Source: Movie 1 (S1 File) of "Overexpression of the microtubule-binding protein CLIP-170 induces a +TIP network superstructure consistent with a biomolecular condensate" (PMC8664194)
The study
The authors express the microtubule-binding protein CLIP-170 in cultured mammalian cells at different levels and use live imaging, immunofluorescence, photobleaching and sequence analysis to study how the protein is organised in the cell.

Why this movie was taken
It is the low-expression reference for the other movies. NIH3T3 mouse fibroblasts were transiently transfected with CLIP-170 carrying EGFP at its N-terminus and filmed live by widefield fluorescence 24-27 h later, with no drug treatment stated. Single panel, greyscale; brightness reports GFP-CLIP-170, plus any background or autofluorescence. Yellow numbers mark cells: 0 is an untransfected cell; 1 to 4 are transfected cells ranked by the authors from lowest to highest expression, judged from fluorescence intensity. The numbers lie beside or on the cells. A printed clock runs from 0 to 117 s over 40 frames, so about 3 s per frame. Scale bar 10 µm.

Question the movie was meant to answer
Where is GFP-CLIP-170 in cells expressing it at low levels, how does its distribution change over time, and does this differ between cells with different expression levels?

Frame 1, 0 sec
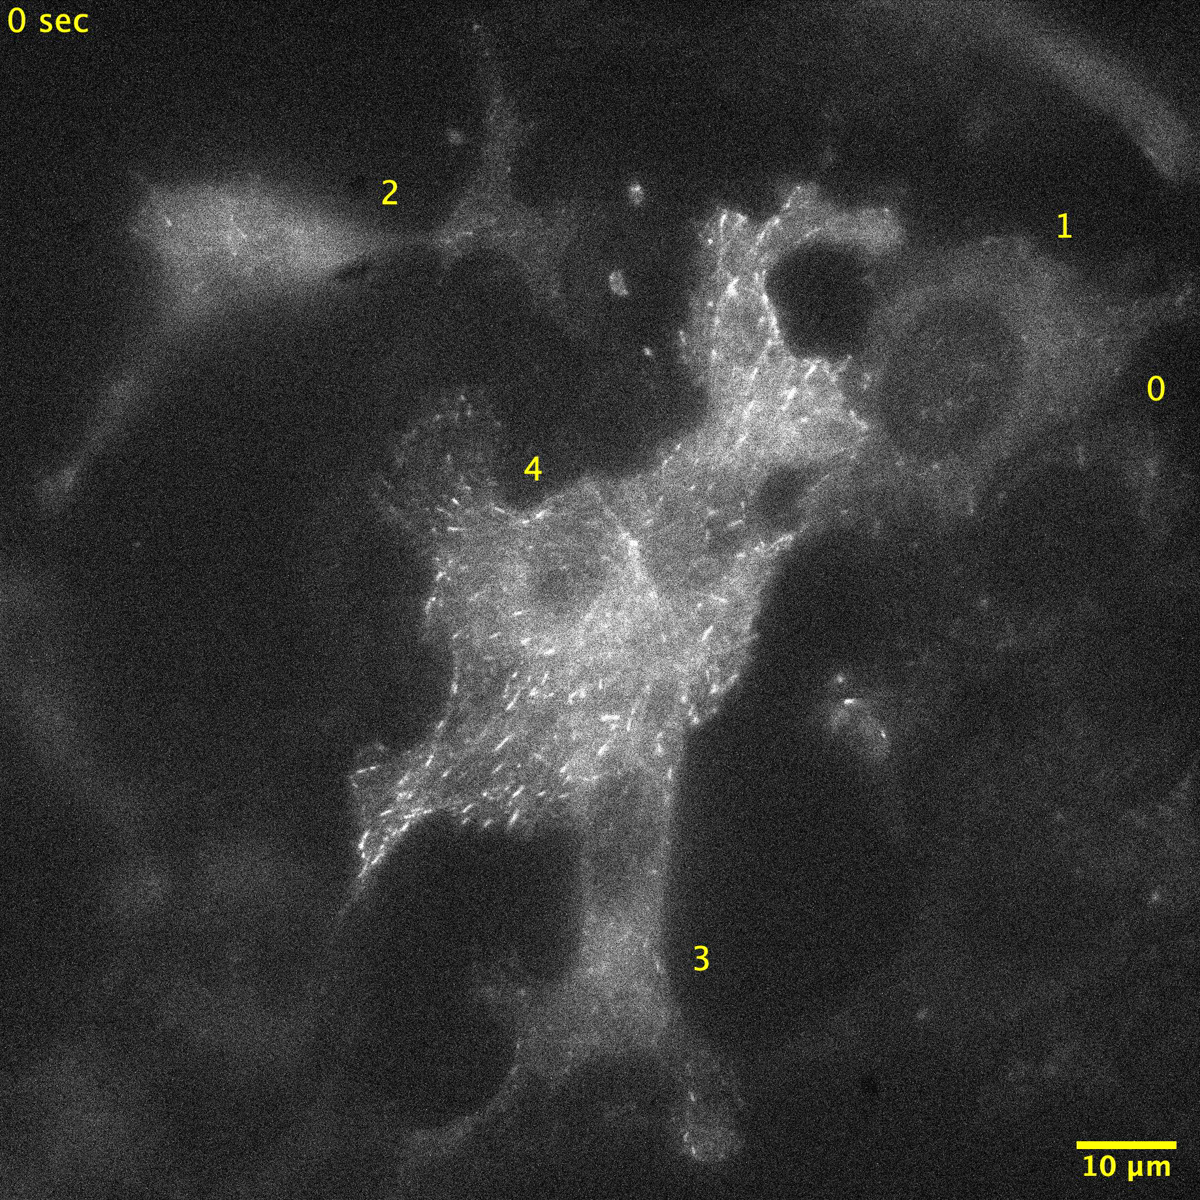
Fibroblast microtubules usually keep their minus ends near the cell centre while their plus ends grow and shrink toward the periphery. CLIP-170 is a plus-end tracking protein: in other work, its CAP-Gly domains bind EB1 and tubulin at freshly grown ends, and fast exchange with a cytosolic pool leaves a comet that marks growth and fades when growth stops. The movie asks whether low levels of GFP-CLIP-170 keep this pattern, and whether it shifts as expression rises.

In cell 4, the highest expresser, GFP-CLIP-170 is already split between two pools. Short dashes, about 1-2 µm long, probably sit on growing plus ends; many lie along the axis of the protrusions and crowd toward their tips, as expected of microtubules running outward. Between them lies a diffuse haze, probably unbound protein, dimmer over the nucleus. The brighter line across the cell body may be a fold or a border between overlapping cells.

Cells 2 and 3 show mostly haze with a few dashes, though cell 2 looks thick and out of focus, which would hide comets. Cell 1 is faint with a darker nucleus, and untransfected cell 0 barely exceeds background. A still image cannot show whether the dashes move.

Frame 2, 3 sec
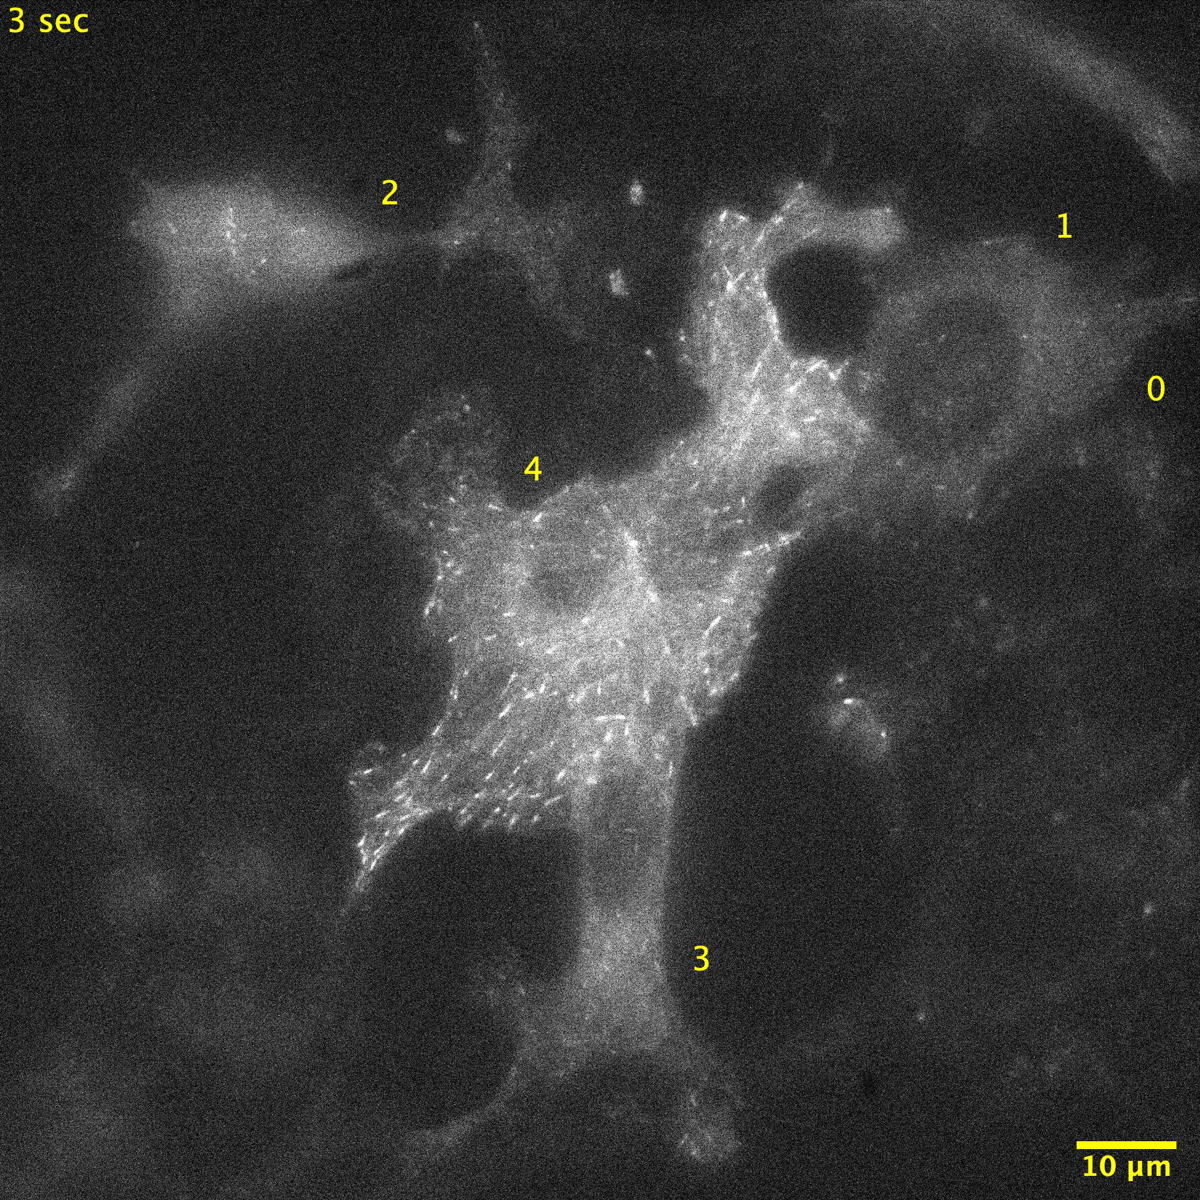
Cell 4's growing plus ends carry GFP-CLIP-170 outward, so the dashes behave as tracking comets. In the lower-left protrusion most dashes at 0 s have a counterpart 3 s later about 0.3-0.6 µm nearer the tip along their own axis, while the cell outline and the bright specks between cells stay put. That is 0.1-0.2 µm/s, somewhat below the 0.23-0.24 µm/s average reported for plus ends in HT-1080 cells and neuronal axons [PMC8606533, PMC4962100]. A dash about 1.4 µm long therefore overlaps its earlier position, and many can be matched from one frame to the next; only the most crowded ones cannot. The shared lengthwise direction shows microtubules growing in parallel toward the tip.

The diffuse pool is unchanged above background, as expected if bound and free protein exchange steadily. Cell 2 now shows a clearer row of dashes in its body, so lower expression does not preclude plus-end binding, though focus may contribute. The upper part of cell 4's bright line has dimmed, which makes a purely static fold or border less likely.

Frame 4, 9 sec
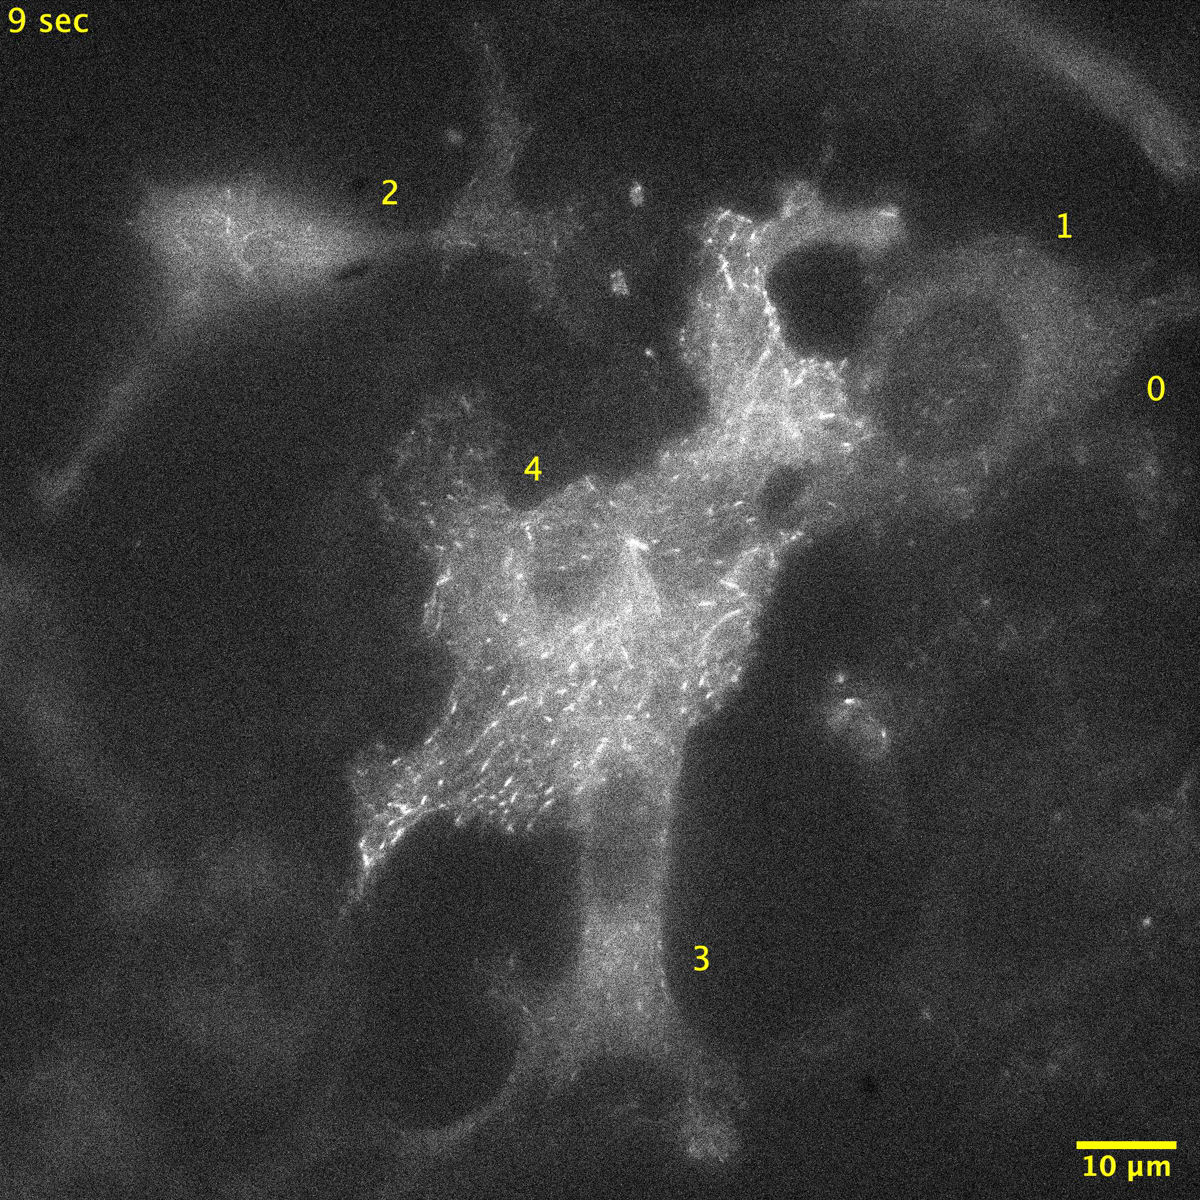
Cell 4's plus ends keep advancing, and one shows how growth leaves a trail. Near the right margin a single dash has moved about 3.4 µm along a curve toward the edge since 0 s, roughly 0.4 µm/s and among the fastest here, while its GFP-CLIP-170 streak lengthened from about 2 to nearly 6 µm. A fast-growing end probably leaves bound protein behind before it dissociates; in other cells EB comets also lengthen with growth speed [PMC8606533].

In the lower-left protrusion, dashes continue outward at about 0.15 µm/s and still crowd at the tip, within an almost unchanged outline, so growth is feeding a stable array rather than extending the cell.

More dashes show around and over the nucleus, and cell 1's nuclear outline is crisper, so a slight focus shift may have revealed some of them. Cell 2 retains short dashes and shows fine curved strands; bound protein outside the comets is possible, but too faint to judge.

Cell 4's bright spot remains beside the nucleus while the streaks above and below it change, as a centrosome region with departing ends would, though a fold is not excluded.

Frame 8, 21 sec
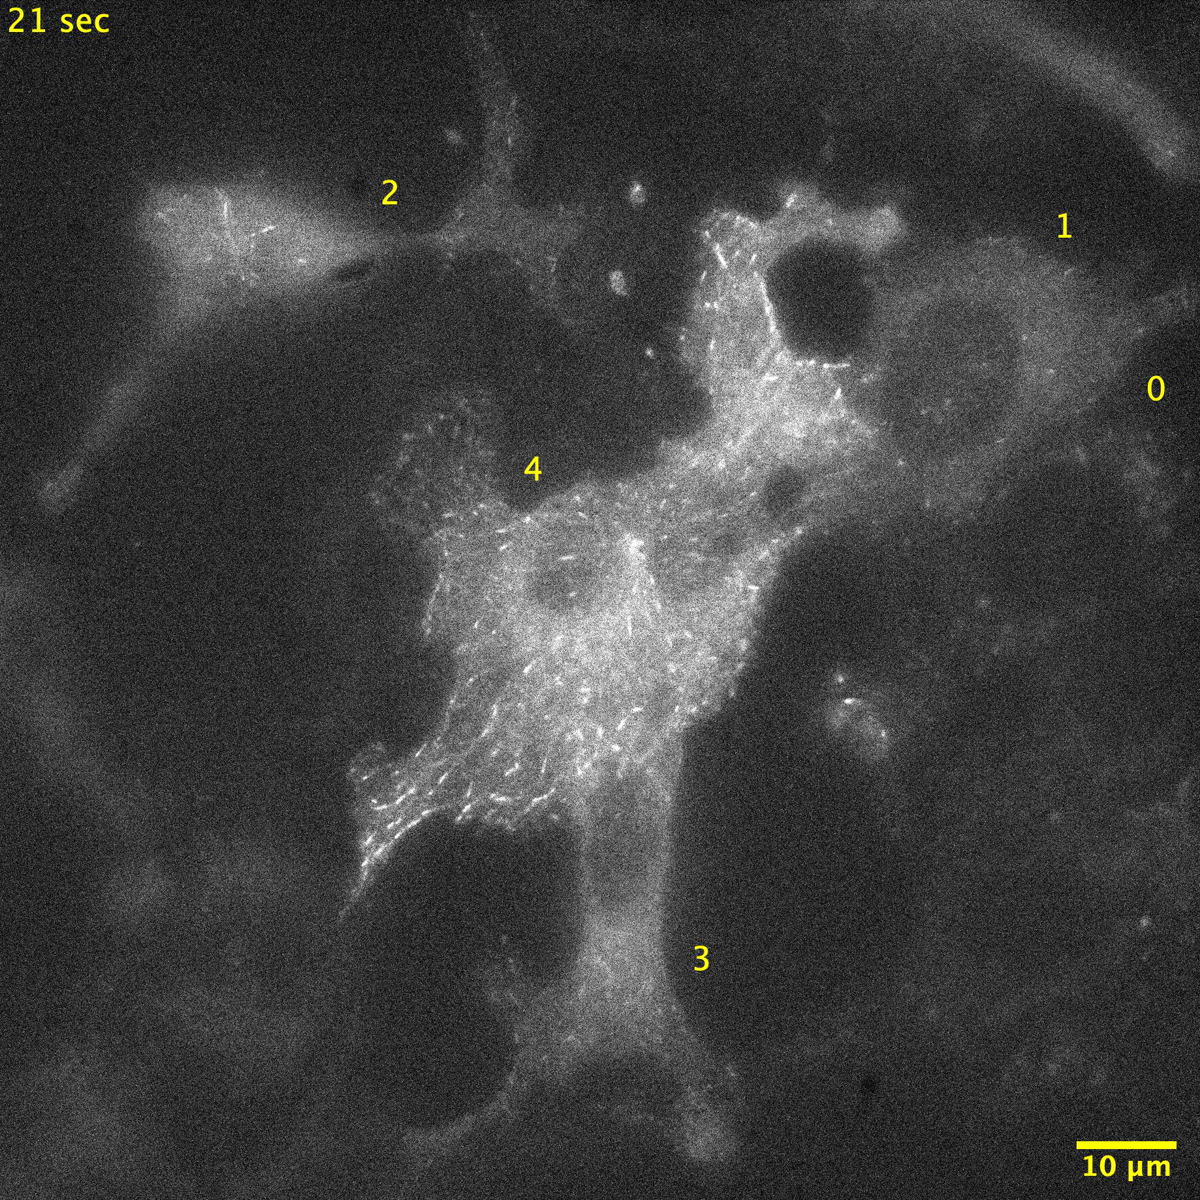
Cell 4's microtubule array holds its shape because its ends keep growing outward through it: of the dashes followed between 9 and 21 s, about seven in eight move away from the bright spot beside the nucleus, at a median near 0.16 µm/s. The long curved streak near the right margin has dissolved; its leading end reached the edge by about 12 s and the trail behind it faded within seconds, so GFP-CLIP-170 does not stay on the older microtubule. In the lower-left protrusion, dashes travel almost end to end, probably because several plus ends follow the same bundle. A similar file runs along the edge facing the gap beside cell 1.

The bright spot stays in place between two dim, rounded areas, possibly two nuclei, while dashes leave its surroundings and the streak below it varies. This favours a centrosome over a border between cells.

Cell 2 shows the same arrangement: its brighter streaks, one about 4 µm long, radiate from a point in its body, probably its own centrosome. The longest could be comets in line or a trail behind one end. Cell 3 has small dashes moving from its bright neck into its lower processes. Cell 1 remains mostly haze.

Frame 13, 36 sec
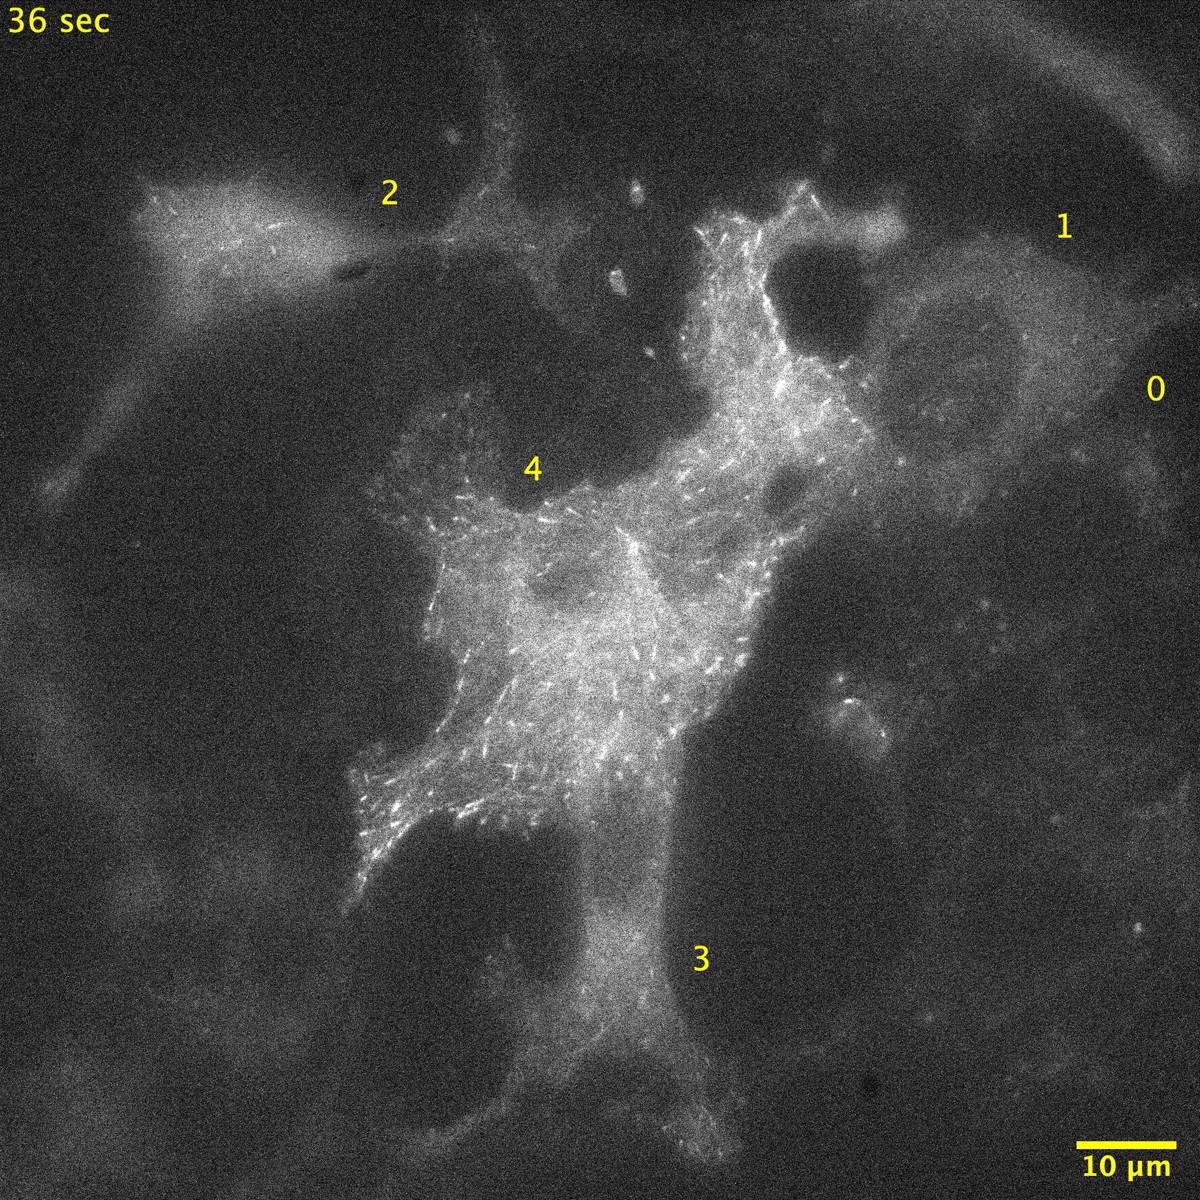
Cell 4's microtubules grow out from a centre beside the nuclei, with GFP-CLIP-170 marking their ends as they leave it. The bright spot stays put, while below it individual dashes move steadily away, one after another, at about 0.2-0.3 µm/s toward the lower cell body; a short streak also points the opposite way. Outward travel from a fixed point favours a centrosome over a fold, though there is no centrosome marker.

At the periphery, several short dashes along the right and lower margins point obliquely toward the edge, so some ends seem to reach the cortex as others run alongside it. The line facing the gap beside cell 1 persists because successive comets move along it, probably on one bundle.

Cell 2's bright streak toward its thin process is still about 3 µm long. It has crept outward since 21 s rather than staying fixed, so it is probably a growing end with a trail, not a stably coated stretch. Cell 3's small dashes move down into its lower processes at about 0.2 µm/s, so plus-end tracking extends to it too. Cell 1 stays mostly diffuse; the few specks over its nucleus do not move and are not comets.

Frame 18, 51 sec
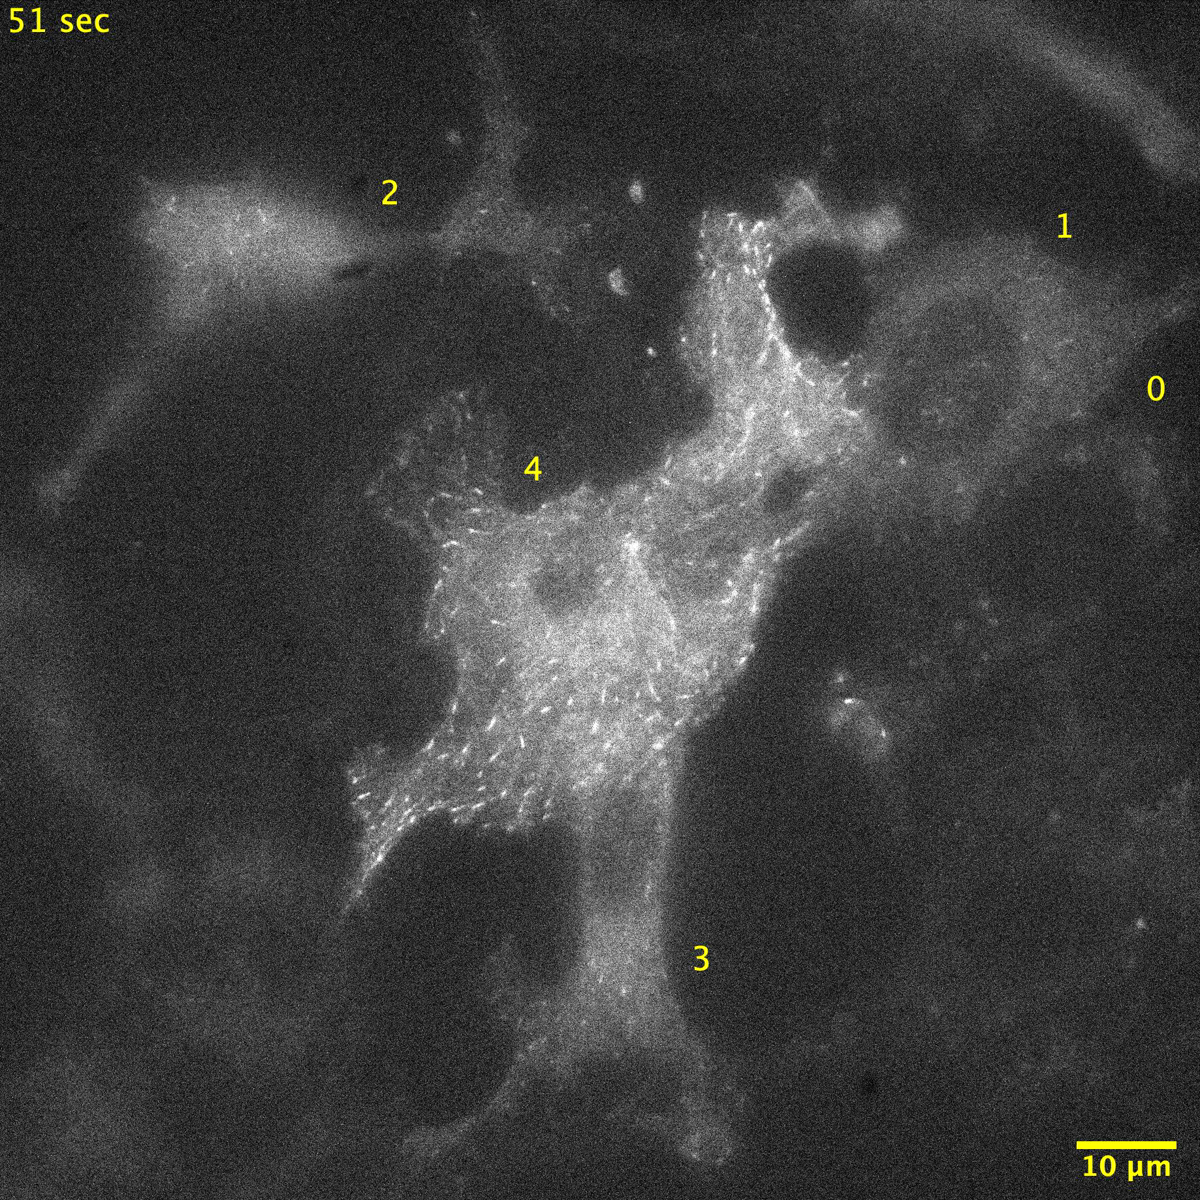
Cell 4's growing plus ends reuse a few routes. Below the steady bright spot, one GFP-CLIP-170 dash after another travels down roughly the same path past the second rounded, dim area; one followed since about 40 s moves at near 0.2 µm/s. The gentle curve now seen there is therefore mostly growing ends and their trails, although faint label along a microtubule could add to it.

The line along the edge beside the gap near cell 1 is resolved into dashes in a row that move toward the tip of the upper protrusion, so several ends share one bundle. Along the right margin, more dashes now run parallel to the edge where many had pointed obliquely at it, probably because ends arriving from the interior turn along the cortex.

Cell 3's dashes, clear in its neck and body, keep moving into the lower processes at about 0.2 µm/s. Cell 2's ends radiate from its own centre at a similar speed, and dots and short dashes occupy its thin process nearest cell 4.

Cell 1, the lowest expresser, now joins in: from about 42 s a short, faint dash beside its nucleus moves in a straight line toward its thin process. Plus-end tracking therefore occurs even there.

